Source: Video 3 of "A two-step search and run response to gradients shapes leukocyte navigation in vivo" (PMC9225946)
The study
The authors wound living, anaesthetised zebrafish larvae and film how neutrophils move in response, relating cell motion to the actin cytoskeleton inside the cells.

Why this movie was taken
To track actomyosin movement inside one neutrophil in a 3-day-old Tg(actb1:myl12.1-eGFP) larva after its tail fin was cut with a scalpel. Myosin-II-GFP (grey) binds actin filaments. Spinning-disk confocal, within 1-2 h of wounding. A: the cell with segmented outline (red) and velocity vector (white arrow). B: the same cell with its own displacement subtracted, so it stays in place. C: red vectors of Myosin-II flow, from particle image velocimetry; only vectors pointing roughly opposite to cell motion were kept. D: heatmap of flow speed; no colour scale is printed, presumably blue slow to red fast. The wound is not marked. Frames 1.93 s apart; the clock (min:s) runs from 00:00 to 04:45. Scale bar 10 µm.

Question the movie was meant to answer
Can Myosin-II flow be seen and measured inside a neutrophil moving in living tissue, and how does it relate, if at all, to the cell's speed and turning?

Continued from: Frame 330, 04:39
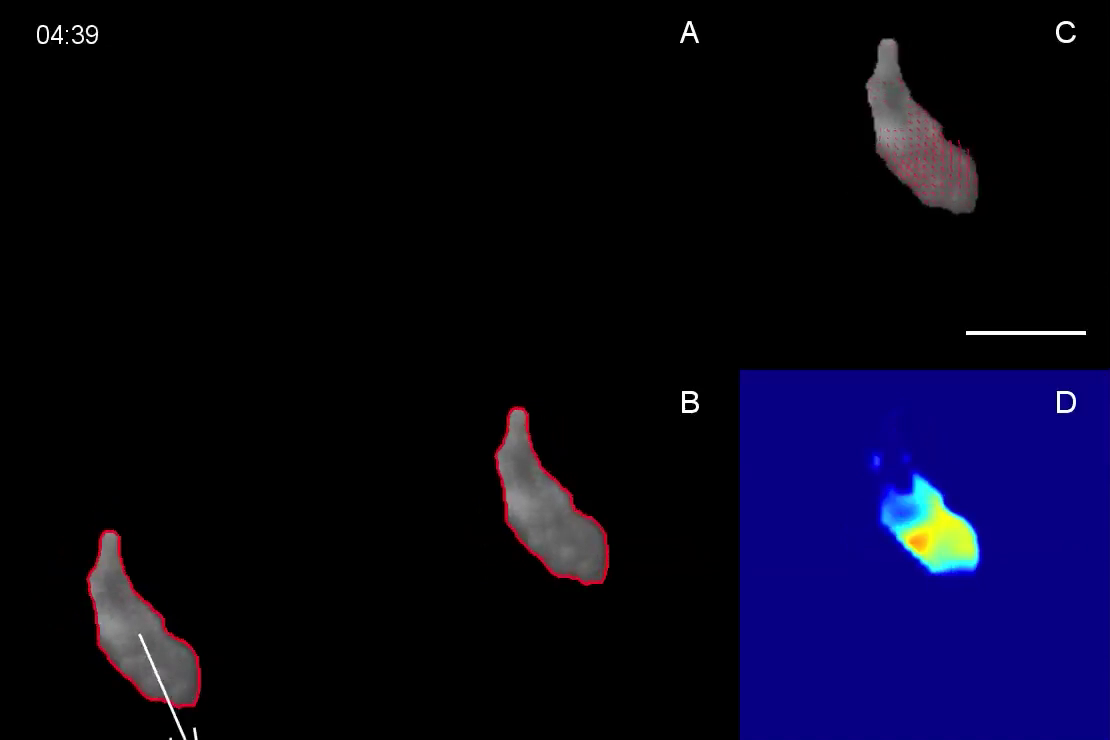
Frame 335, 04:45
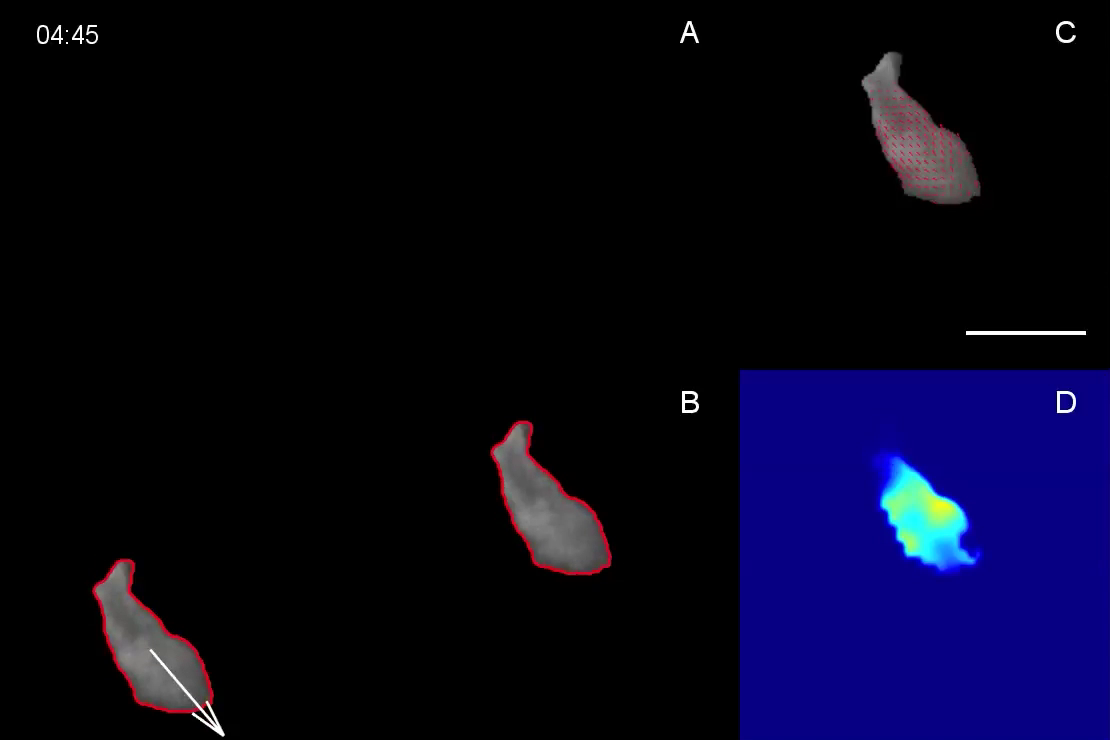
The neutrophil ends the movie streamlined behind one front, drawing its rear forward while the leading edge advances little. The tail tip comes in nearly 3 µm, against about 1 µm of forward and sideways gain at the front, so the cell shortens from roughly 16 to 14.5 µm. Rear contraction probably drives this, yet the tail retains almost no measured flow, since a catching-up tail yields few rearward vectors. Its final sideways hook is unexplained.

Heading swings back about 20° toward the front's own axis by 04:41, so the inner-flank turn noted at 04:39 was brief. Speed drops by about 30%, from 21 to 15 µm/min, then both hold nearly steady. Flow weakens at the front, extends into the mid-body and settles into peaks on both flanks, as in earlier straight runs. The Myosin-II-GFP patch at the closed cleft fades as that flank smooths.

Overall, this cell shows measurable Myosin-II flow that tracks speed with no visible lag, much of it attributable to displacement subtraction, while flank asymmetry predicts turning inconsistently. One cell cannot establish cause.

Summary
The neutrophil crawls by extending lobes at its front, probably by actin assembly, and drawing in its rear, probably by Myosin-II contraction. It moves about 48 µm net in 04:45 along a path of some 57 µm, at 1–29 µm/min, while its heading ends about 90° from where it began. Front and rear often advance out of step: it elongates by 00:13, then nearly stalls and shortens by 00:52 as the Myosin-II-rich tail is pulled in. Its fastest moments, 02:38 and 03:59, come as a lagging rear is freed or drawn in.

It steers largely by choosing between competing lobes. Two fronts compete from about 01:03 to 02:05. A front split around a fixed point is resolved by 02:26, and the snagged remnant is absorbed by 02:40. The cell fans out and slows around 03:14, is single-fronted again by 03:30, and surges from 03:51 to 03:59. It splits again around 04:05, absorbs one arm by 04:39 and finishes streamlined. Several turns follow visible lobe growth, as expected from neutrophil-like HL-60 cells in collagen, which turn less often without Arp2/3-dependent pseudopods (PMC5614560). At 02:36, however, the heading changes before the new lobe is distinct. The unmarked wound leaves unknown whether these choices were chemotactic.

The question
The movie answers this partly. Myosin-II movement is visible and measurable. It is most convincing where material moves rearward in the tissue itself: in the front third at 03:43–03:47, at roughly 3–6 µm/min, and in a bright spot that shifts about 2 µm by 03:57.

Mean measured flow tracks speed closely (correlation about 0.87, no visible lag). Much of this is expected from displacement subtraction: on average the Myosin-II texture moves forward at only about a quarter of the cell's speed, so material nearly at rest in the tissue appears to stream backward. In Drosophila germ cells, Myosin-II flow near the rear likewise matches migration speed, which was read as propulsion (PMC9473612), so near-stationary Myosin-II could equally mean a well-gripped, force-bearing network. The blanks at 00:52 and 01:26 largely reflect brief heading reversals that made the direction filter reject vectors. The link is not proportional: speeds are similar at 02:42 and 03:30, yet peak flow looks higher at 02:42, if the heatmap scale is constant.

Turning shows no consistent rule. Fast flow lies inside the turn at 02:42–02:51, but outside it near 00:17 and 04:12; across the whole movie, the faster flank matches the direction of the next turn only about half the time. Direction filtering and one cell prevent causal conclusions.

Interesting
1. The neutrophil's clefts stay within about 1 µm in the tissue at 02:07–02:24 and 04:05–04:24, and the losing arm withdraws actively by 04:28. It may be probing routes around unlabelled obstacles. Confidence is moderate for withdrawal, lower for obstacles. Label the matrix and neighbouring cells, and inhibit contractility locally.

2. Myosin-II abundance and measured flow separate: at 02:42 the tail is about twice as bright as the body but retains almost no flow. The motor may contract or anchor the rear without streaming relative to it. I am confident of the mismatch, but not its cause, since tail catch-up and filtering contribute. Co-image F-actin, a volume marker and active Myosin-II, and analyse unfiltered flow in the tissue frame.

3. A Myosin-II-rich waist forms at 03:47–03:51, condenses to a spot, then dims as the rear closes in by 04:03. It may be a transient contractile ring helping to pull the tail past a constriction. Confidence is low to moderate, because folding could brighten it. Use fast 3D imaging with a membrane marker, then laser-cut the waist.

